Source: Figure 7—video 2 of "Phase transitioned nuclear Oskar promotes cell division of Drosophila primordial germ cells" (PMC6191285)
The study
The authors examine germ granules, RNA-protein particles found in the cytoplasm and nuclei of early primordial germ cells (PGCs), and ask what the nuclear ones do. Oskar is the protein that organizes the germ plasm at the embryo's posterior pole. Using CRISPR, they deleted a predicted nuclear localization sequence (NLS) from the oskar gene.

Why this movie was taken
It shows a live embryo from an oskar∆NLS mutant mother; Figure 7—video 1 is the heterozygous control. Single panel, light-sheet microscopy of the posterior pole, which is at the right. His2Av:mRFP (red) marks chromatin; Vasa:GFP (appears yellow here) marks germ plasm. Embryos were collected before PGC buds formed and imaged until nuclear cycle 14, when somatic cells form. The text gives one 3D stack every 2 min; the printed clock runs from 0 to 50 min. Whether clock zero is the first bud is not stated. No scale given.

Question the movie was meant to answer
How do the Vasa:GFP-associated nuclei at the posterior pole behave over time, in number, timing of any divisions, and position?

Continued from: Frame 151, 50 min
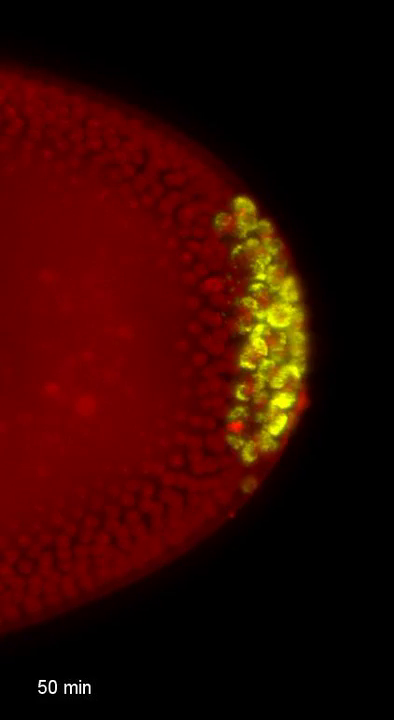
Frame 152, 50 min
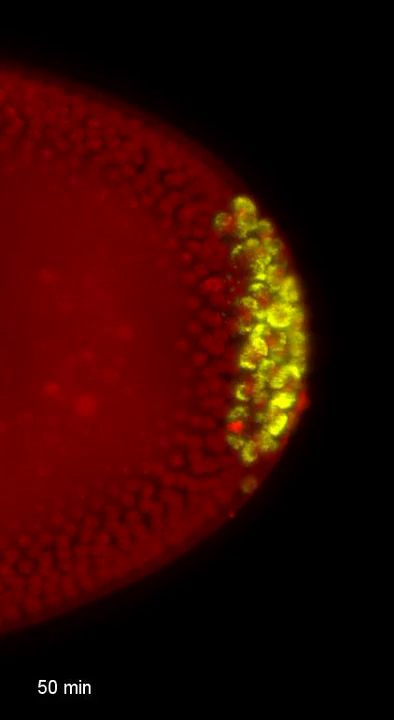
The pole cells and somatic nuclei show no biological change here. The clock still reads 50 min, and every Vasa:GFP shell and His2Av nucleus keeps its shape and place, so this is almost certainly the last stack shown again. It says nothing about whether the very bright inner nucleus is finishing mitosis or dying, and it does not extend the evidence that somatic division has stopped.

The same stack does show how unusual that nucleus is. Where other pole-cell nuclei can be seen, their His2Av is dim and diffuse, so most of these cells are probably in interphase. In wild type, pole cells become mitotically quiescent around this stage, and the mutant cells could be doing the same. One final plane cannot separate lasting arrest from a long interphase. The cluster sits several cells deep beside Vasa-free somatic nuclei, so pole cells still form and stay posterior without Oskar's NLS.

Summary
Maternal germ plasm turns nuclei reaching the posterior pole into primordial germ cells (PGCs), while the other nuclei keep dividing in shared cytoplasm. At 0 min, Vasa:GFP forms a cortical cap, so Oskar lacking its NLS still anchors germ plasm. By 4-10 min the cap breaks into buds, several with Vasa-poor cores that are probably nuclei. Facing Vasa crescents at 12 min, smaller bodies at 14 min, angular clumps at 16 min and re-forming shells at 18 min suggest at least one division round, probably using centrosome-held granules to share germ plasm. By 32 min most PGCs are rounded, with diffuse His2Av inside Vasa shells. The somatic nuclei may divide around 12-14 min, and clearly go through mitosis at 22-24 and 40-42 min, when most PGCs do not follow; the last division spreads as a wave from the pole. By 50 min swollen somatic nuclei fill the cortex, consistent with early cycle 14, and the PGCs remain clustered at the pole. Completed membrane separation is never directly shown.

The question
Partly answered. Position is clearest: Vasa-associated nuclei stay at the posterior pole, beside Vasa-free somatic nuclei (32, 42 and 50 min). Their number probably rises early: separable Vasa bodies in view go from about 7-12 at 10-12 min to 18 at 16 min and 21 at 22 min, then stay between about 19 and 29 with no clear trend to 50 min. These are bodies in one view, not nuclei, and part of the rise coincides with shifts of the embryo up to 18 min. Timing is less certain: one round is likely at 12-18 min. Later, single condensed PGC-like nuclei at 26, 36-38 and 46-50 min suggest scattered, unsynchronised divisions, but no separating PGC chromosomes are resolved. Whether the mutant PGCs divide less cannot be judged without tracking nuclei in 3D and comparing them with the control.

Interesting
1. One inner PGC has a bright His2Av bar at 46-48 min, with Vasa capping both faces, like a metaphase plate; it is shorter and brighter at 50 min and does not separate. A slow or stalled mitosis is most likely, but dying chromatin is possible. Phospho-histone H3, a spindle marker and cleaved-caspase staining would separate these.

2. Vasa is uneven: some PGCs are bright, others dim, and fine specks lie beside Vasa-free nuclei at 50 min. PGCs may inherit unequal shares, with some germ plasm left in the soma. I am moderately confident, because depth also alters brightness. Whole-volume Vasa measurements with a membrane marker, in mutant and control, would test both.

3. The yolk withdraws from the pole and the PGC cluster is compressed twice, at 26 and 44 min, each time within about 4 min of the start of a somatic mitosis, while the envelope stays still. The cluster spreads again by 28 min and mostly by 50 min. Cytoplasmic flow toward the pole might press on it. That the change recurs makes a link to the cell cycle likely; the mechanism is a guess. Tracking yolk flow and PGC shape across several embryos, then altering cortical myosin contraction, would test this.

